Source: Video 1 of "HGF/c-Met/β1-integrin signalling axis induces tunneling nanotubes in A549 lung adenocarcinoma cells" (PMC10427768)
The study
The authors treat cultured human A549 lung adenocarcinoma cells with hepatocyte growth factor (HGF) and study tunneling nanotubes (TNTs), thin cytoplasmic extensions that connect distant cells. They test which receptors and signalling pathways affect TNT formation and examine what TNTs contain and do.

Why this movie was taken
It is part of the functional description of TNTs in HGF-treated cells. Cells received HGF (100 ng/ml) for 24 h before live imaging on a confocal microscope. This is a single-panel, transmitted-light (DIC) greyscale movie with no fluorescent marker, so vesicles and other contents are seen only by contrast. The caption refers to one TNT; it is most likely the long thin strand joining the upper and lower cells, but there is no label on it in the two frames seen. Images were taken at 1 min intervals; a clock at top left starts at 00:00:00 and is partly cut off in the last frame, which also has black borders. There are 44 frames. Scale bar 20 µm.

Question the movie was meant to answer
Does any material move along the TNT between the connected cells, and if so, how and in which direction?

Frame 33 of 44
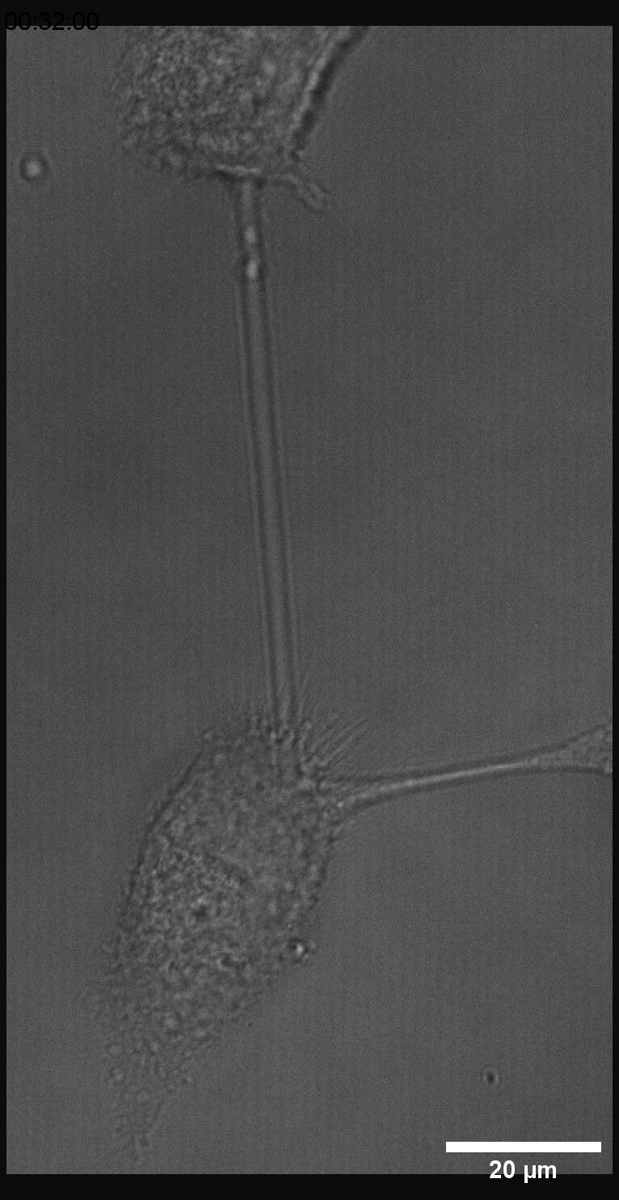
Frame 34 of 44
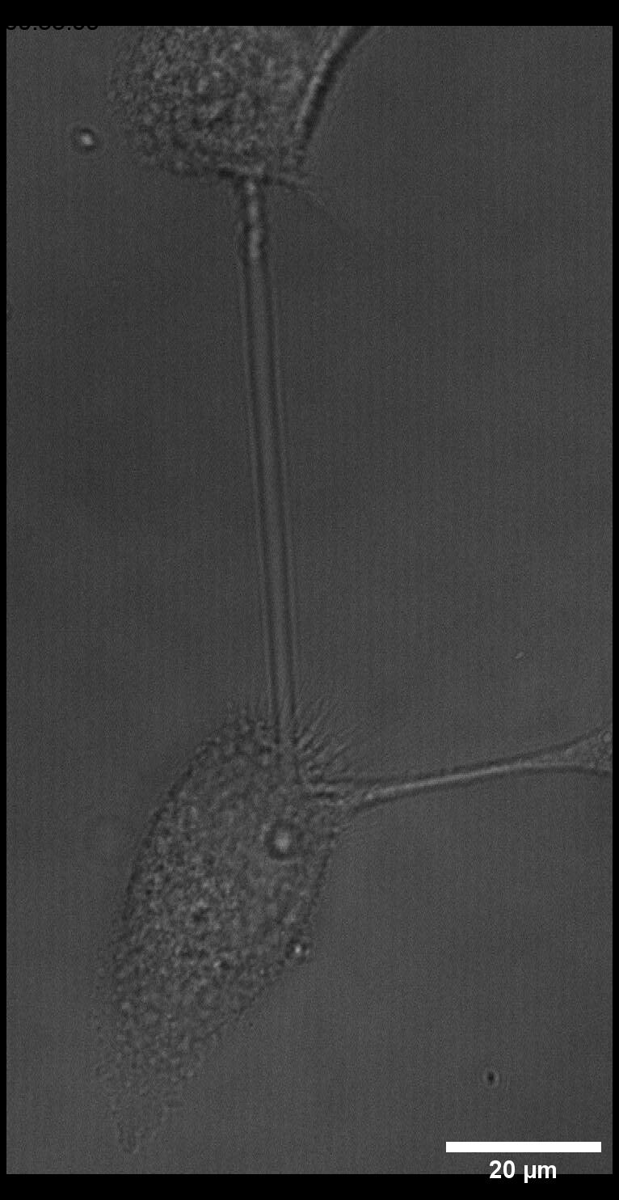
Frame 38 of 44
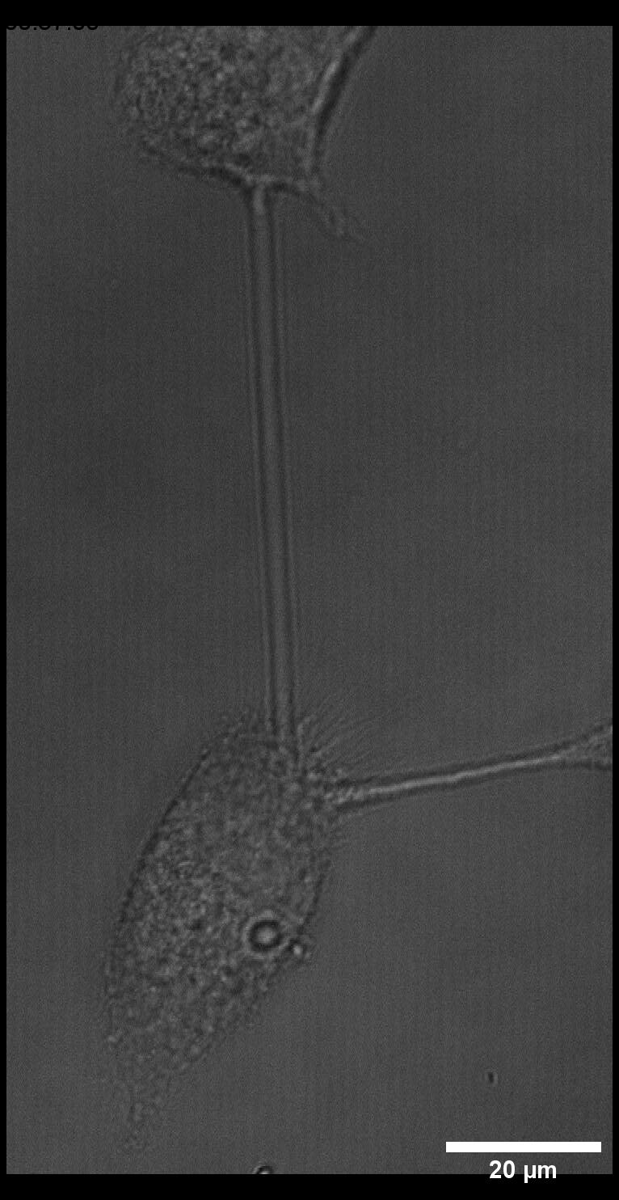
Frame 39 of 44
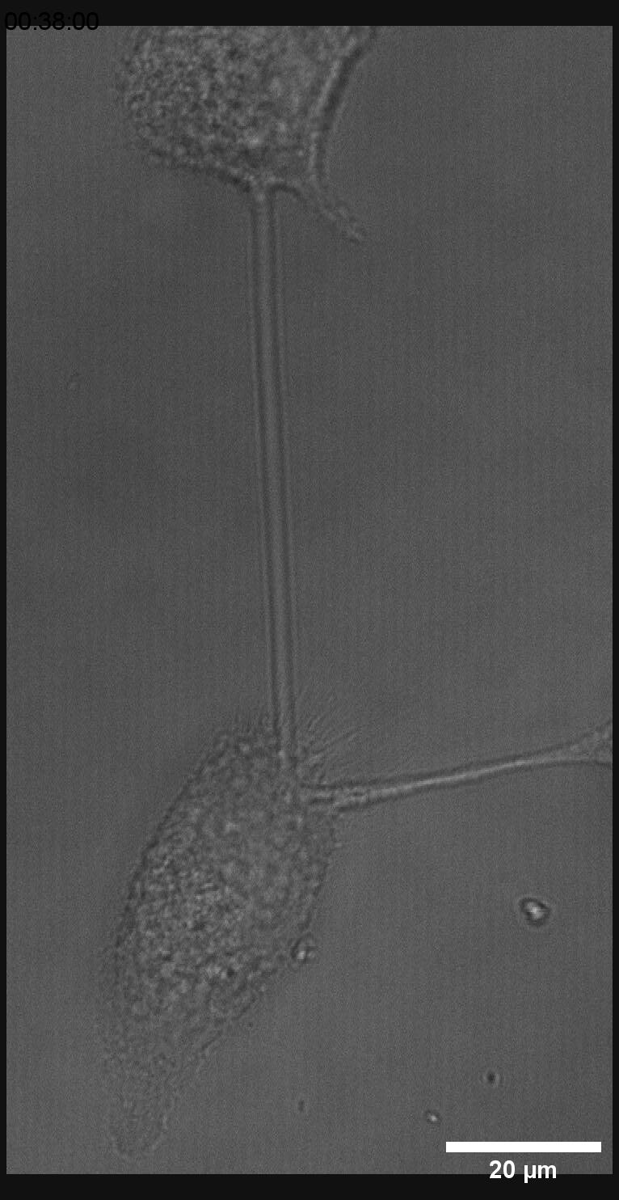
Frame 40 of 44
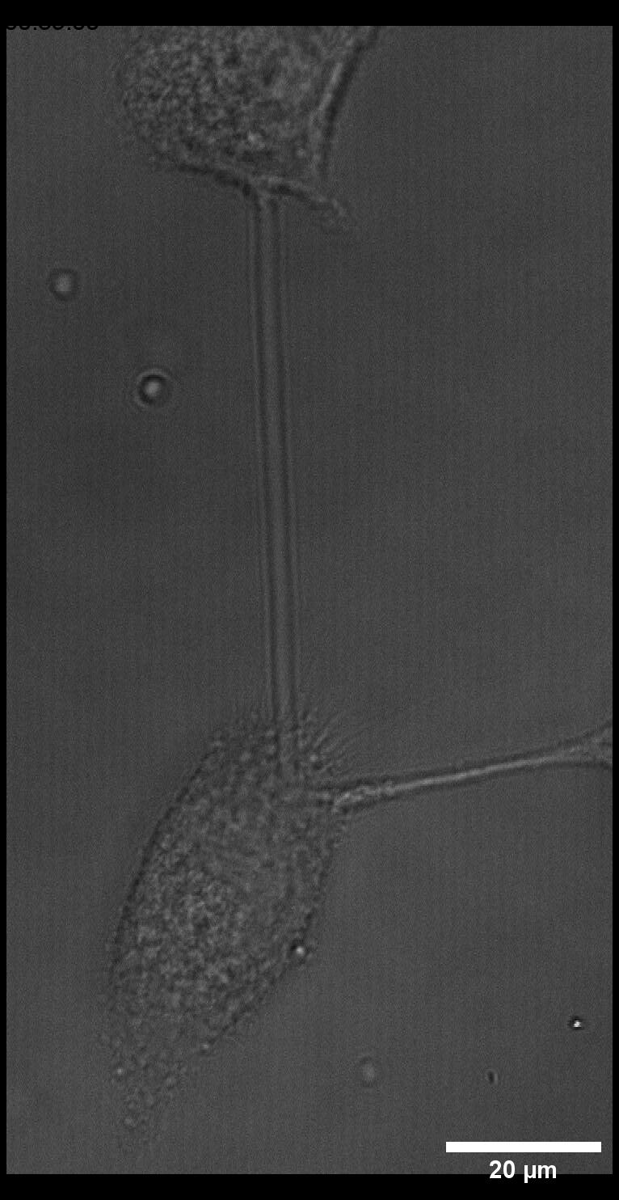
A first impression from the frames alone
Granular material ends in a side-jutting tip and then withdraws: possibly a retracting process lying on the TNT. Seen: in frame 36 the bright material runs down from the upper cell along one side of the strand and ends in a kinked tip that projects sideways, while the strand continues smooth beyond it. In frames 37-39 it shortens toward the cell. Notes 12 and 13 favour cargo entering one item at a time. Inference: the same images fit a thin process of the upper cell that overlaps the TNT and is reeled in, or the end of one of two paired protrusions sliding apart. The 'delivered cargo' would then be the upper cell withdrawing its own material. A vesicle leaving through the side, or passing debris, is also possible; only one frame shows the tip clearly.

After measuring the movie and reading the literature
Side tip on a moving nanotube swelling
In one frame of one movie, material finishing its trip along the thread joining two lung cancer cells ends in a small sideways tip; the movie cannot say whether this is the rough rear of a travelling swelling or the end of an arm the upper cell is pulling back.

Which cell owns the tip cannot be tested here: the movie is one plane with no membrane label. Everything below concerns one strand.

The observation holds. In 1 of 44 frames (36) a bright column hanging from the upper cell ends in a kinked spot 1.3 µm to the left of the strand's axis, and the strand runs on smoothly beyond it. The other 8 frames from 31 to 39 show no side tip. The end then moves from 7.5 to about 2.5 µm below a fixed row by frame 39, in uneven steps. Frame 36 is probably nearer focus than frame 35.

The interpretation, that the upper cell is pulling back its own process, is undecided. Against it, the swelling is irregular long before it arrives. By eye it bears side bits or a crossbar in 4 frames 20-25 minutes earlier, and the disturbance beside the strand at the swelling exceeds all clean windows of the same frame on at least one side in 28 of 28 frames. That measure also responds to simple widening, so it shows irregularity and not a jutting tip. The contents are also not a rigid unit: the bead train lengthens from 5.4 to 14.2 µm between frames 17 and 29 and its leading beads reach the junction first.

For it, the strongest side structure is in the trailing half in 19 of 26 frames, as a retracting tip would be. In Fig 2A of the paper a tubulin-positive part ends partway along one actin strand. And electron microscopy of neuronal nanotubes has found free tips of both cells within one apparent tube.

A test for a thicker strand above the swelling came out within the range of smooth control frames (20 frames). It does not settle the matter: the control range is wide, 5 of 20 frames had darker edges above the swelling with t>3, and the smallest detectable process was not measured.

In the other movies the tip and withdrawal appear in 0 of 4. A swelling with thin side filaments appears in 1 of 3 separate fields (V2), and that swelling may be moving only because its strand is dragged.

The paper prints what matches frame 36 as the last panel of Fig 3A, with the tip visible and the column arrowed as a vesicle. The passages read do not mention the tip.

I favour an irregular bead-filled swelling merging with the upper cell (about 55%) over a reeled-in process (about 25%). What is left is a caution: in this movie, arrival at the cell edge is seen, and delivery into the cell is not.

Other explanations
(a) A process of the upper cell, or one of two paired protrusions, lying on the strand and reeled in over the whole movie: about 25%. FOR: trailing tip; strand continues beyond it; trailing side structure in 19 of 26 frames; Fig 2A stub, 1 arrowed strand, fixed cells. AGAINST: bead spacing changes, though a contracting process allows that; no thickness step at the swelling. Test: width and edge-darkness step in 20 frames (9-28), median -0.07 µm and +0.026, inside the placebo 5-95% ranges (-0.75 to +0.41 µm; -0.096 to +0.056). Individual frames went both ways: depth steps with t>3 in the direction of a darker strand above the swelling in 5 of 20 frames (10, 13, 26, 27, 28), and a width step of the opposite sign in frame 10 (t=-4.8). No planted-signal check was made, so a thin process is not excluded.
(b) Reeling-in only at the end, of a short protrusion of the upper cell that met the swelling: about 10%. FOR: column continuous with the cell edge in frames 36-38. AGAINST: the tracked end continues the path of the last bead.
(c) Vesicle leaving sideways or debris: about 6%. Debris crosses the strand in frames 13-14. AGAINST: the tip is joined to the column; no free particle near it in frame 37.
(d) Focus or DIC artefact alone: about 2%; would not make a one-sided kinked end.
Unassigned: about 2%.

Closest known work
Nearest opened: PMC6341166 (passages), EM of neuronal TNTs. Same: one TNT can be a bundle of tubes with tips 'extending/retracting' from neighbouring cells, vesicles inside tips of opposite orientation, cargo bulging the tube, some closed ends. Differs: fixed neuronal cells, tubes near 200 nm, no live withdrawal. Left as new: only a single live, unlabelled sequence compatible with such a tip in A549 cells, not shown to be one.
PMC10427768 (source, opened): same movie, read as vesicle transfer.
PMC11035862, PMC9806176 (keyword look only): no match for bulge, gondola, dilat or swelling.
PMC6334941 (abstract opening only): theory of bodies moving in membrane tubes.
Other searches gave nothing closer in titles or openings; a check returned mostly dental papers, so the search is weak.

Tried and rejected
(1) A thicker strand above the swelling: suggested by a check, not supported once local background and slope were included; the gradient is also present in frames 1-6. (2) Automatic extent of granular material: upper end unreliable, only peaks used. (3) V2 as a case of travel along a strand: the bulge moves 54 px (12.6 µm) in 28 min, but by eye the right cell's tip moves about as far, so the strand may be dragged. (4) Side of the lateral structure: not usable, eye and a check disagree in frames 12-13. (5) Tracker values after frame 39: junction edge.

